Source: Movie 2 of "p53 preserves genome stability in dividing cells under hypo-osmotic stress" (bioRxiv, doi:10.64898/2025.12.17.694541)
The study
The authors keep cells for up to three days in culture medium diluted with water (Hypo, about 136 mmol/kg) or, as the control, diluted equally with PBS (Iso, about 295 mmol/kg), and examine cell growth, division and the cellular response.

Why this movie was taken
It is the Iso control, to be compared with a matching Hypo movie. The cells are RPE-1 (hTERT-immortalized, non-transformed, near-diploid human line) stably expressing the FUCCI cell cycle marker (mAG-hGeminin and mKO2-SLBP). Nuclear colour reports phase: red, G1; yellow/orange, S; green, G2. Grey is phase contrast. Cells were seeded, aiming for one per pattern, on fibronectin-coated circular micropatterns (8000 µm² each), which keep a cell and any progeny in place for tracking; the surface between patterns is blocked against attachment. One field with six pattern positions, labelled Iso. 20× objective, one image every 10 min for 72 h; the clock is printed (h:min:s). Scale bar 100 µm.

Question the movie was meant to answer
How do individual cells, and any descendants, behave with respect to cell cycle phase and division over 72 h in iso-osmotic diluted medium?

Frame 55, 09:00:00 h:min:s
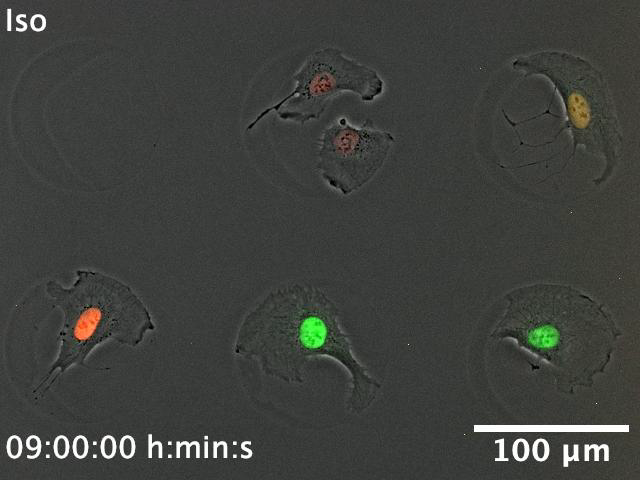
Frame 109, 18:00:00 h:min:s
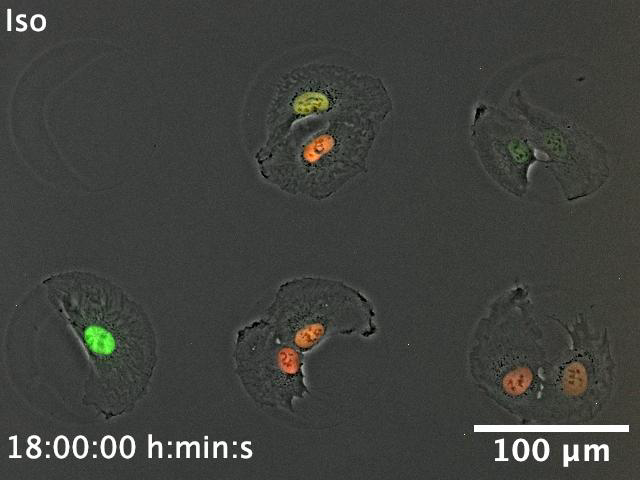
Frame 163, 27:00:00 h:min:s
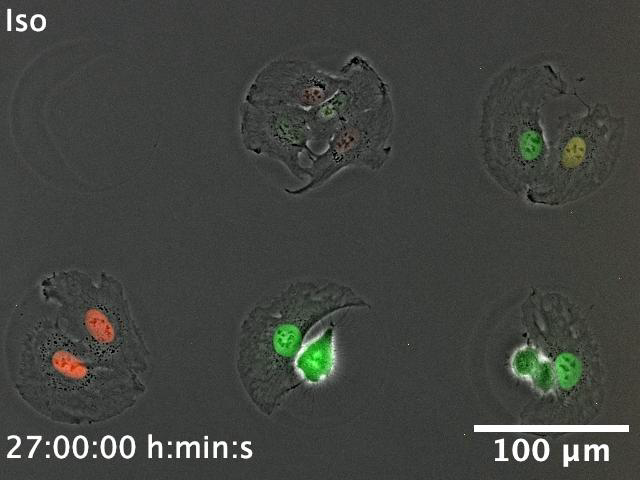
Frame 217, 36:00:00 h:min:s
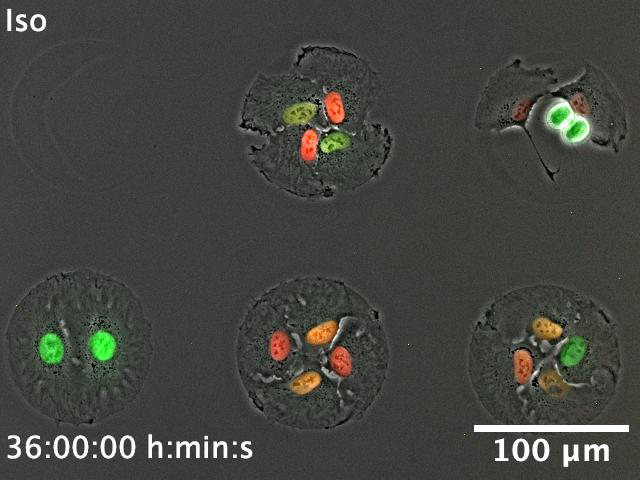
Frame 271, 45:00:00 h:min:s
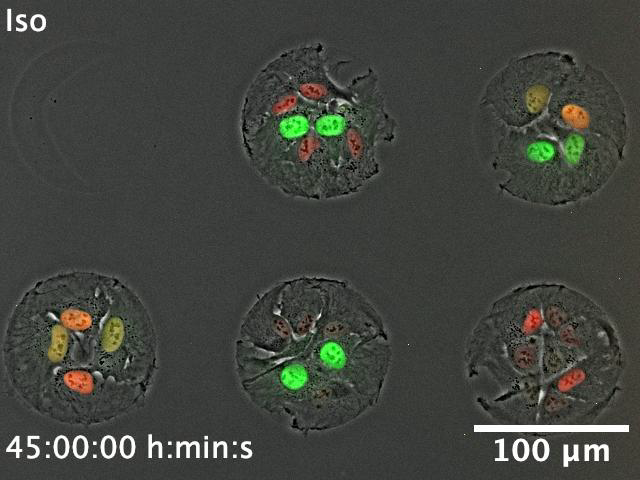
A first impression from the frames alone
Apparent G2 is long in most founders and short in late cells, opposite to the G1 trend. Seen, with phase called from reporters: G2 lasts about 9 h in the lower-middle founder (03:00-12:00), about 6 h in the upper-right and lower-right founders, at least 6 h in the upper-middle one and about 3 h in the lower-left one, which entered G2 last. Late cells spend about 2-3.5 h (lower-right 61:40-63:20; lower-left and upper-right about 3-3.5 h). Inference: founders may have been delayed by replating, medium change or first illumination and then recovered. Alternatively the brighter SLBP of later cells takes longer to fade below detection, making G2 look shorter. This matters because the Iso control may contain its own early G2 response, which would confound comparison with Hypo.

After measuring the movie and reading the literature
Apparent G2 shortens by generation, partly from readout
In this one control field the stage that looks like G2 was about an hour shorter in third-generation than in second-generation cells (on 5 of 5 discs by one measure), but only 1 of 4 measurable founders was slow, and part of the change comes from brighter red marker taking longer to fade.

Missing first: nothing in these files marks S exit independently, there is no second Iso FUCCI field, and the one red-free test (geminin onset to mitosis) did not reach significance.

RPE-1 cells here carry geminin (green), which builds from S phase until mitosis, and SLBP (red), lost around the end of S. "G2" is the time a nucleus looks green only, and depends on when red is judged gone. The reader's claim is that this is long in most founders and short in late cells.

Tracking founders and descendants gives a different shape. Of four measurable founders one is long (9.4 h), two are 4.9 h and one is 0-4 h depending on the rule; the fifth was already green. Their mean equals generation 2. The decline comes afterwards: 5.1, 3.9 and 2.6 h in generations 2, 3 and 4 (n=10, 20, 7) by fixed threshold; 6.8, 5.4 and 4.3 h by half of each cell's own red peak. Between generations 2 and 3 the half-peak value falls on 5 of 5 discs and the fixed-threshold value on 4 of 5. Cells on a disc are relatives; with discs as units, 5 of 5 is p=0.06. A tracking-free count broadly agrees.

Redder cells fade for longer and show shorter G2 (rho +0.64 and -0.56), and 46% of late red-positive nuclei are near the display ceiling. So the reader's brightness alternative is supported. It may not be everything: in unclipped generation 2-3 cells the half-peak interval still shortens after adjusting for brightness (-0.55±0.18 h per 10 h). Geminin onset to mitosis falls from 9.2 to 8.5 h (p=0.17). I infer a real shortening of perhaps half an hour to an hour, enlarged by the readout; its cause is untested. The last generation is also right-censored. Nor is the trend opposite to G1 at this step: G1 is 8.3 then 7.7 h, and cells with longer G1 have longer G2 (rho 0.39).

A founder delay is poorly supported. In the paper's H2B cells, Medium and Iso mitoses begin near time zero (Supp Fig 1C), and the text places the 4 h entry delay in Hypo alone.

Confounding of Hypo looks small here: four Hypo generation-2 cells have G2 of 7.3-11.7 h (half-peak 8.8-12.5), against 3.4-7.1 h (half-peak 5.4-8.3) in ten Iso ones. That is one field each.

The paper gives no phase durations by generation. PCNA measurements give mean G2 of 3.4-4.0 h with wide spread (PMC6423720), so generation 3 is ordinary.

Deciding test: PCNA with SLBP in the same cells, unsaturated data, several Iso and undiluted fields.

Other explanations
(1) Pure readout effect (about 33%). For: brightness correlations, clipping, non-significant geminin interval; the reddest founder (lower-left, peak 174) has the shortest founder G2. Against: 50%-of-peak trend in unclipped gen2-3 cells. Not excluded, since SLBP turnover could change with reporter level; the lower-left founder's red decay is itself slow (k 0.30 vs 0.75-0.92 per h).
(2) Founder delay from replating, medium change or first light (about 7%). For: 1 of 4 founders at 9.4 h, medium replaced just before imaging. Against: the other three are 0-4.9 h and founders = gen2; in the paper Medium and Iso mitoses both begin near 0 h with no gap (Supp Fig 1C), and the text says the 4 h entry delay of Hypo is absent in both. Those are H2B cells, not replated on patterns, so replating itself is untested.
(3) Sampling of a variable G2 plus censoring (about 10% as sole cause; it certainly contributes to gen4 and founder spread). For; wide published RPE G2 spread; disc-level p=0.06. Against: all 30 gen2-3 cells divided, so censoring cannot make that step.
(4) Cumulative phototoxicity: would be expected to lengthen late phases, the opposite sign (inference).

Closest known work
Nearest opened: PMC6423720 (Chao 2019; passages): PCNA-tracked RPE, U2OS, H9; mean G2 3.4-4.0 h, G1 and G2 both highly variable, phases uncoupled. Same: RPE-1, 10 min frames, and our gen3 mean (3.9 h) lies in that range. Differs: independent S/G2 marker, undiluted conditions, no generation trend in the passages read. Left as new: only the tentative gen2-to-gen3 drop in one field.
PMC5464964 (Zerjatke 2017; passages): endogenous PCNA reporter in RPE-1; notes FUCCI-type tools rely on overexpressed degron reporters. No SLBP fade bias in what I read.
PMC11564245 (PIP-FUCCI; passages): sharp S/G2 marker, HUVEC G2 1.8 h, lag of geminin signal noted. Different reporter and cell.
PMC4202296 (abstract only): radiation lengthens first green phase in HeLa-Fucci; different cause.
Searches returned no paper on G2 shortening over generations on patterns or on SLBP brightness biasing G2.

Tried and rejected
Automatic mitosis calling mis-assigned swapped tracks and gave zero or negative G2 for some crowded cells; replaced by joined chains checked on montages. Gen4 per-cell sampling is 7 cells and favours early dividers; the tracking-free count is the check, but overlaps lower it on the lower-right disc. The lower-left founder's G2 moves from 0 to 4 h with the rule. 'Long G1 makes bright red, so short G2' was dropped: red peak vs G1 rho 0.30 (p=0.11), and G2 vs G1 is positive (rho 0.39, p=0.03), against it. A check crashed before the clipping test; rerun in a check. Not runnable: PCNA, raw unsaturated images, second Iso or undiluted-medium FUCCI field.

